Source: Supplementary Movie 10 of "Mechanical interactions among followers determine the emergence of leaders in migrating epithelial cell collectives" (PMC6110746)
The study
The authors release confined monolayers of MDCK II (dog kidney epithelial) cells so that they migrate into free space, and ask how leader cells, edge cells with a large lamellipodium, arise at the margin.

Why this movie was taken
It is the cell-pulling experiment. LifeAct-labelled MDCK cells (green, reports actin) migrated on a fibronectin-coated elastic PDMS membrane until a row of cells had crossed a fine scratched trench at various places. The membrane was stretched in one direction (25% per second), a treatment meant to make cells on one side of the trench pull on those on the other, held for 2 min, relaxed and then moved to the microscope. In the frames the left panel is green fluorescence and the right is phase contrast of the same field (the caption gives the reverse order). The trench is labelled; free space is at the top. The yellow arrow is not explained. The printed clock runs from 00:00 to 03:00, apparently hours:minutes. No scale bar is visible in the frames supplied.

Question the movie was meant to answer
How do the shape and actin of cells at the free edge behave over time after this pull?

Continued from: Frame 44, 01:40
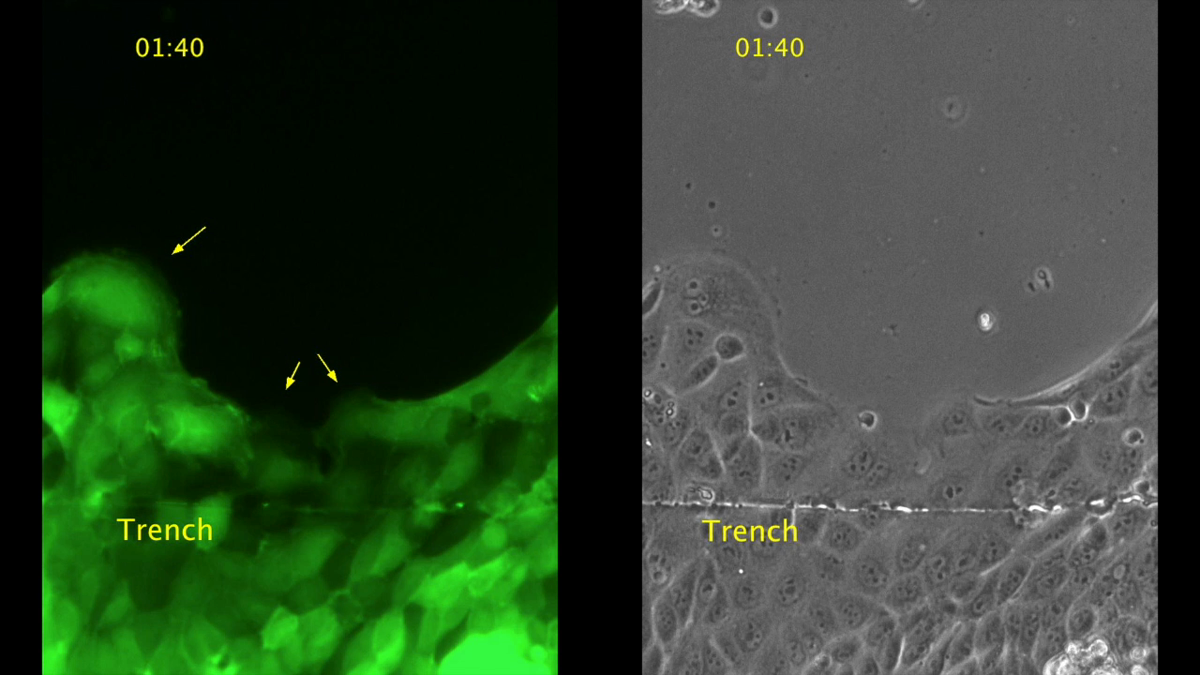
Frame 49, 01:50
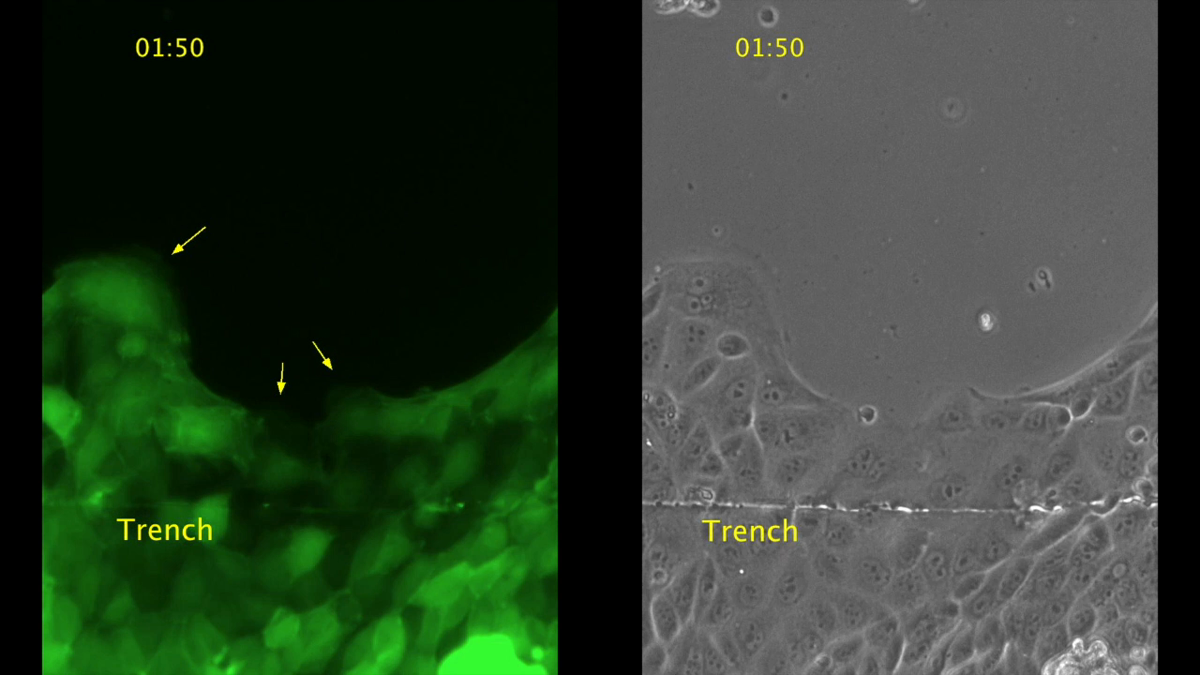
The left flank between the first protruding cell and the notch base has stopped ruffling and pulled into a smooth concave arc. Its LifeAct patches and shallow step are gone, and a fine LifeAct line and continuous phase rim now run along the edge. This fits protrusion giving way to a marginal actin bundle under tension, probably contracted by myosin and anchored between the protrusive cells at either end. Sheet-wide LifeAct dimming could hide small patches, but the smoothing is also clear in phase.

The cell at the first arrow gains ground again toward the notch, and its nuclei shift a little the same way. At the notch base, the faint aprons from the two sides close in on the cleft until only a narrow, very dim gap remains, so crawling cells are probably filling the deepest part of the V. A sharper cusp marks where the right lamella meets the smooth flank, perhaps reflecting tension there.

Behind the left margin, one daughter of the first division becomes oval but stays compact in phase. Behind the right margin, the two small bodies flatten and their LifeAct-dim patches merge into the sheet, as daughters re-spreading would, without opening the edge.

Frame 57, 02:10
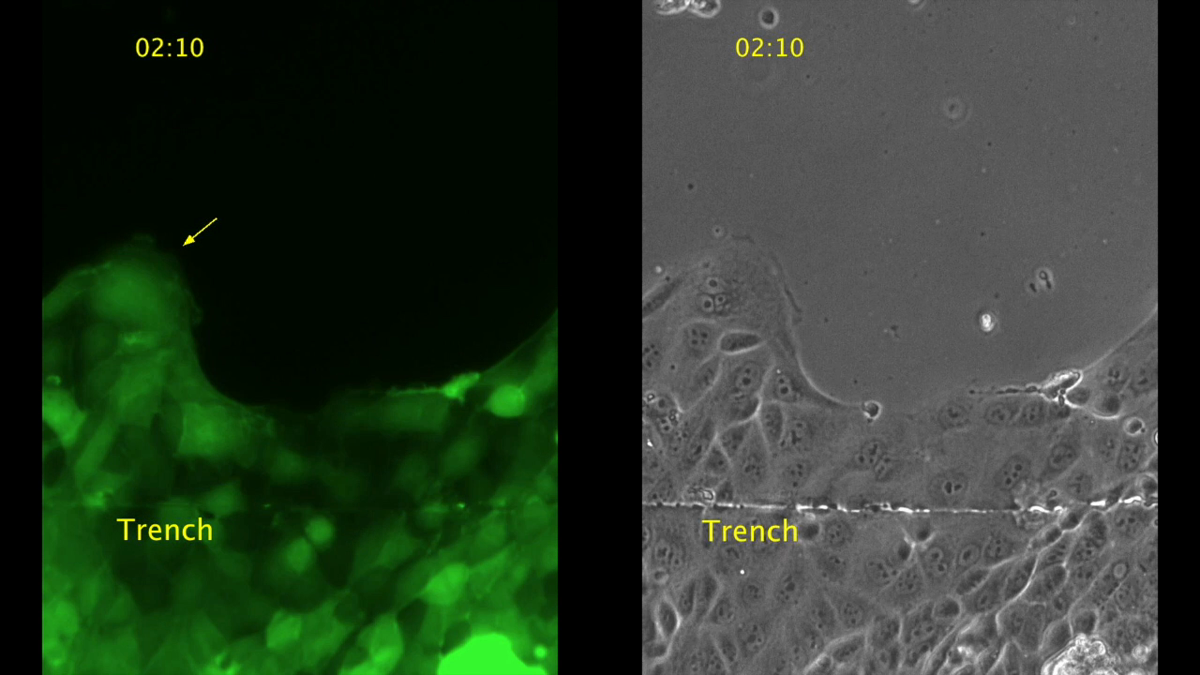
The cell at the first arrow is protruding and moving faster. Its front carries an uneven LifeAct fringe and dark folds in phase, reaching beyond the 01:50 margin, which suggests branched actin assembly with ruffling. Its nuclei shift by about half a nuclear width toward the notch, so the body is being turned into the gap rather than left behind. The left flank keeps its smooth arc and firmer phase rim, supporting a tensed marginal bundle.

At the notch base, the lamellae from the two sides have met by 02:00: the cleft is gone and the V has become a shallow, nearly straight margin. The right lamella flattens and its cusp is lost, while the rim beside it tightens into a continuous LifeAct line. By 02:10 part of that rim has abruptly become a beaded strand ending in a LifeAct-bright, refractile mass. An edge cell has probably contracted and detached, or is dying, so the right margin is no longer uniformly smooth. A compact, LifeAct-bright cell beside it may be rounding for division.

Across the trench, another compact cell becomes two rounded bodies, probably a division, so turnover continues inside the sheet.

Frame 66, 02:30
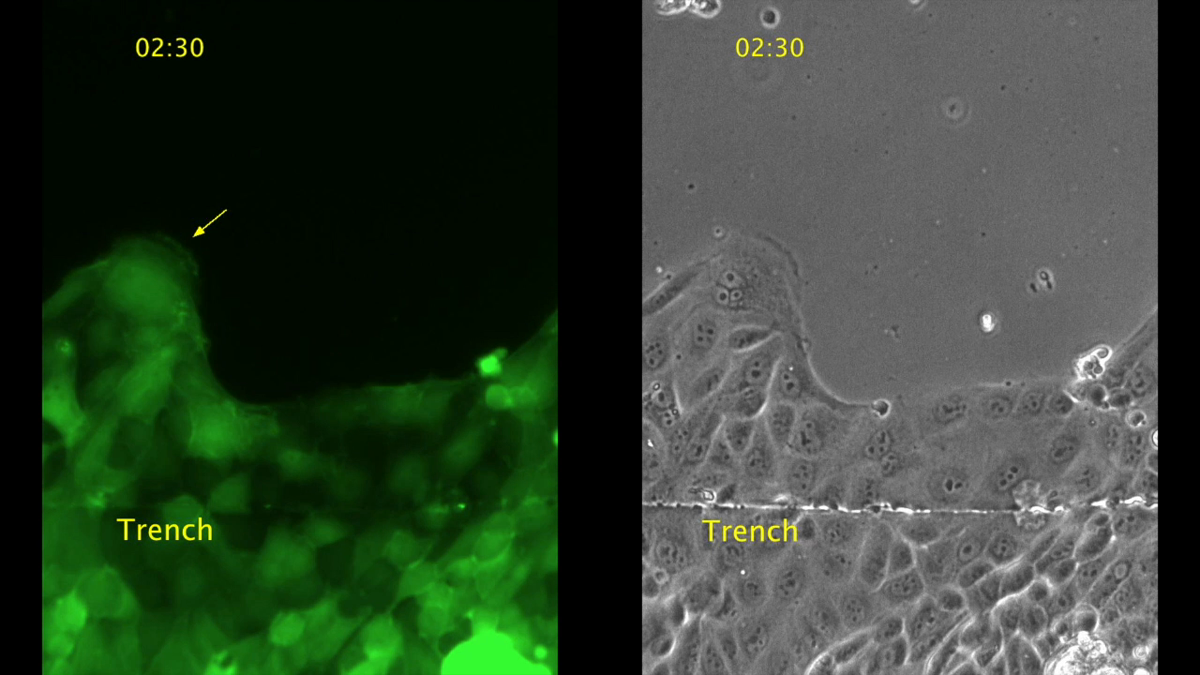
The protrusive cell at the first arrow is translocating at its fastest so far. Its lamella swings outward and toward the notch with a ruffled LifeAct arc at the front, and its paired nuclei move the same way by well over half a nuclear width in twenty minutes while the trench stays put. The nuclei of cells just behind shift in that direction too, though less, and cells across the trench hardly move. Adhesions under the lamella probably bear enough traction to move the body, with cadherin junctions passing pull to the nearest followers. The left flank keeps its smooth arc, with small LifeAct patches near its outer end.

On the right margin, the contracted cell rounds into a LifeAct-bright lobed mass by 02:20 and is blebbed by 02:30, favouring death or extrusion. The beaded strand disappears and the margin beside it is again smooth, with neighbours probably spreading into place. The compact cell next to it becomes smaller bodies, possibly a division.

Across the trench, the two daughters dim and flatten within twenty minutes, confirming division and re-spreading.

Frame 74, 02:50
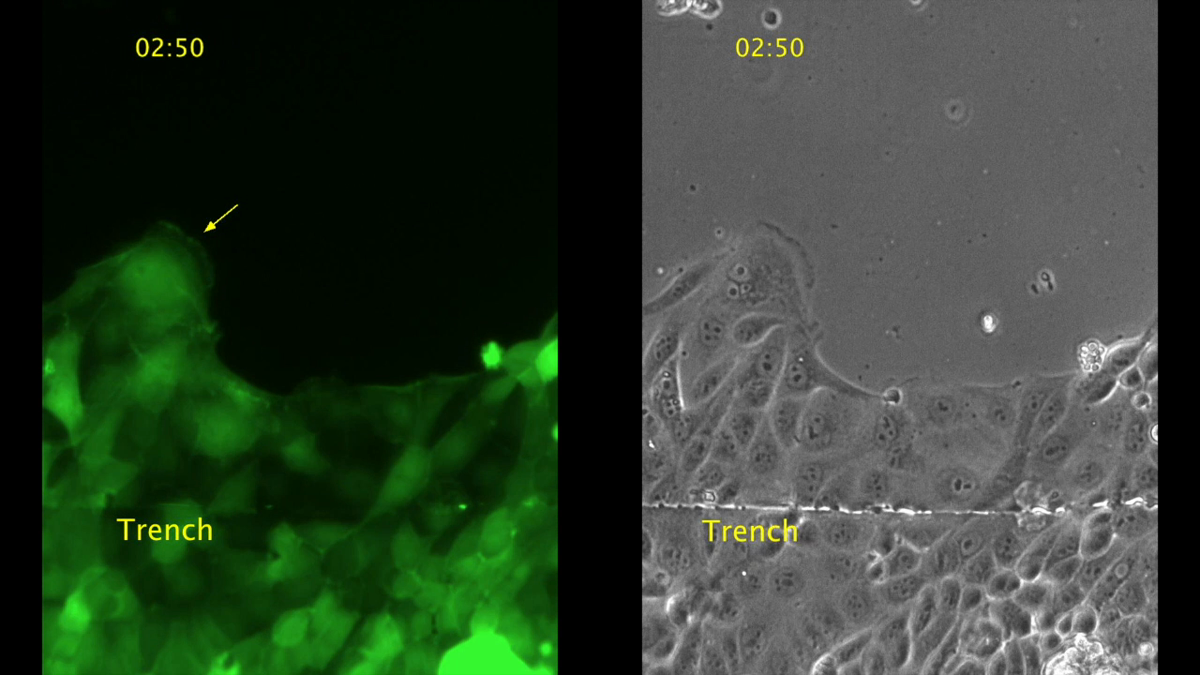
The cell at the first arrow keeps translocating: its ruffled, faintly LifeAct-positive front reaches farther outward and toward the notch, and its nuclei follow again while the trench stays put. Front and nuclei have now gained ground together at this faster pace for most of an hour, so it behaves like a leader. Below it, LifeAct patches and a small phase step return at the outer end of the left flank, and the flank itself moves outward, while the arc nearer the base stays smooth. A small, faint apron bulges from the margin beside the base.

Along the right half of the notch base, LifeAct sharpens into a continuous rim leading toward the rounded, blebbed cell, probably a tensed marginal bundle. Behind this rim, a cell becomes visible as a dim band at 02:40 and narrows by 02:50 into a LifeAct-bright spindle, with a thin tail running across the trench. It is probably stretched or contracting along a line of tension between margin and interior, although active migration could give the same shape. The shape alone cannot tie this to the earlier pull.

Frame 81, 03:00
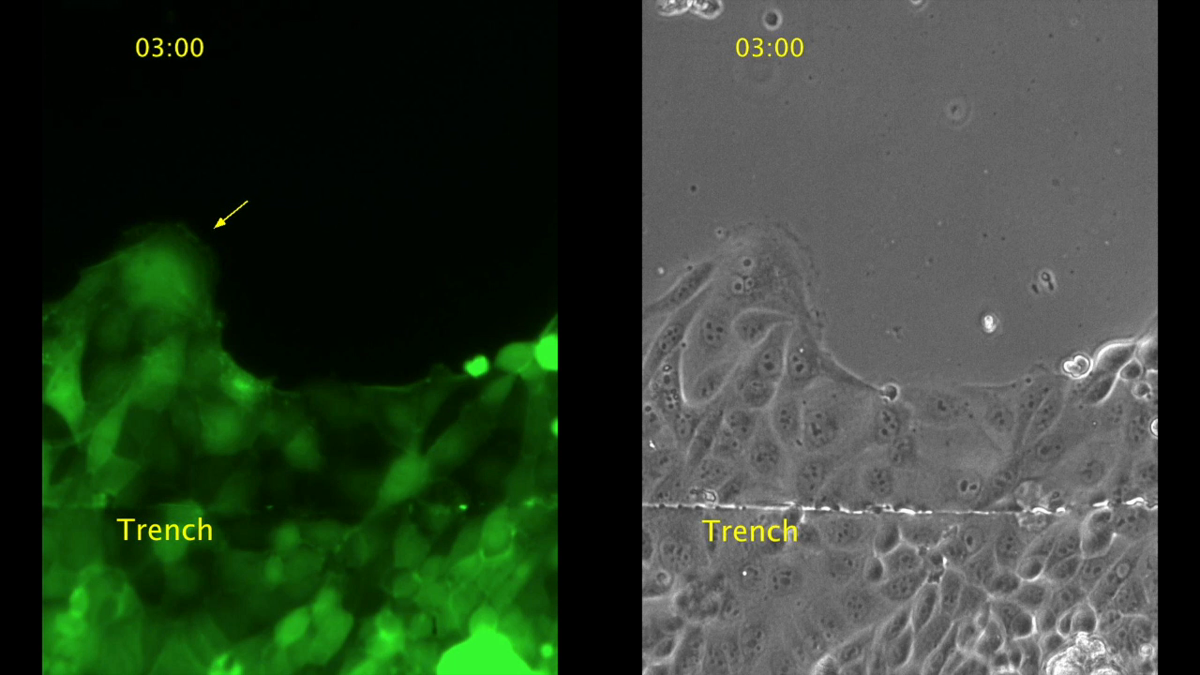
The leader-like cell at the first arrow is still moving forward, but now mostly by bringing its body up behind the front. Its paired nuclei shift outward and toward the notch while the lamella gains little, and the dark folds at its front fade in phase. The ruffles have probably flattened, though lower contrast could contribute.

Along the left flank, LifeAct concentrates into a bright patch near the notch base, more than the slight sheet-wide brightening explains, and the flank edge moves outward there. Local actin assembly in an advancing cell or contraction of the flank cell could do this. The faint apron beside the base draws back, while a small one appears beside the blebbed cell, whose blebs collapse into a compact, LifeAct-bright lobed body, favouring death.

Over three hours the first cell carries its nuclei more than four nuclear widths. Cells beside the notch base also make lasting progress of two to three widths and fill the V, while cells across the trench hardly move. The pull could have promoted this leader behaviour. However, the first cell also sits on a convex corner, where MDCK edges favour lamellipodia (PMC12527913), and without an unpulled control the movie cannot separate the two.

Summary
MDCK cells in an advancing sheet balance protrusion, driven by actin assembly and adhesion to fibronectin, against tension carried by junctions and marginal actin bundles. At 00:00, after the pull, the margin was mostly smooth and deeply notched. By 00:10 the first marked cell and a right-flank cell had thin lamellae; another site, left of the notch base, followed by 00:40. The first cell's paired nuclei followed its front from the first half hour, slowed between about 01:10 and 02:00, then moved fastest. They travelled more than four nuclear widths in three hours, making the cell leader-like.

Cells around the notch base also advanced, by two to three nuclear widths, and their lamellae met and filled the deep V by about 02:00, before their margin became smoother and LifeAct-rimmed. The left flank formed a smooth arc from 01:50, probably a tensed bundle, although LifeAct patches and outward movement returned there later. At least two cells behind the left margin divided between 01:00 and 01:20, and another behind the right margin probably did so around 01:30. One right-edge cell contracted and probably died, with the margin beside it staying continuous. Cells across the trench hardly moved.

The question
Edge cells change from a mostly smooth border to local lamellae within 10 minutes, shown by 00:00, 00:10 and 00:50. At the first cell, a broad, weakly LifeAct-positive, ruffled front persists with pauses while the body follows from early on (00:40, 01:20, 02:10, 03:00). The lamellae near the notch base fill it, then give way to a smoother margin. The flanks mostly keep smooth edges, with a clear LifeAct rim only in places.

The movie answers the question partly: it shows these shape and actin changes clearly, though sheet-wide brightness swings weaken intensity comparisons. It does not show that pulling caused them, because this field has no pre-stretch frame, unpulled control or force measurement. An LifeAct sheet shown in the same paper for its actin belt (Supplementary Movie 11), whose caption mentions no stretch, also sends out edge protrusions within 70 minutes, so protrusion alone is not a signature of the pull.

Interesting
1. The notch-base cells protrude, fill the V, then present a smoother LifeAct rim (00:50 to 03:00). Local geometry may switch cells from crawling to cable-like tension: in other MDCK work, lamellipodia favour convex edges and actin bundles concave ones, and concave edges advance faster (PMC4510701, PMC12527913). The first cell sits on a convex corner, so shape could also help explain its lamella. I am confident of the sequence but unsure of the cause. Notches of set curvature, with and without stretch, plus myosin imaging and laser cuts of the rim, could test this.

2. Cells behind the leader-like cell lengthen and align toward it by 03:00. Its pull may pass through cadherin junctions, although crowding, independent crawling or re-spreading of recently divided cells, some of which lie there, could do the same. I am fairly confident of the shape change, not of force transmission. Traction and junction-tension imaging before and after ablating the leader would test it.

3. A right-edge cell contracts into a bright, blebbed body (02:10 to 03:00) while the margin beside it remains continuous. Neighbours may seal the edge as it dies. I am confident of contraction and moderately confident of death; the earlier lobed cell behind that margin, at 01:30, instead resolved into two bodies that re-spread. A caspase reporter with faster actin and membrane imaging, with light-dose and unstretched controls, could separate death, extrusion and phototoxicity.

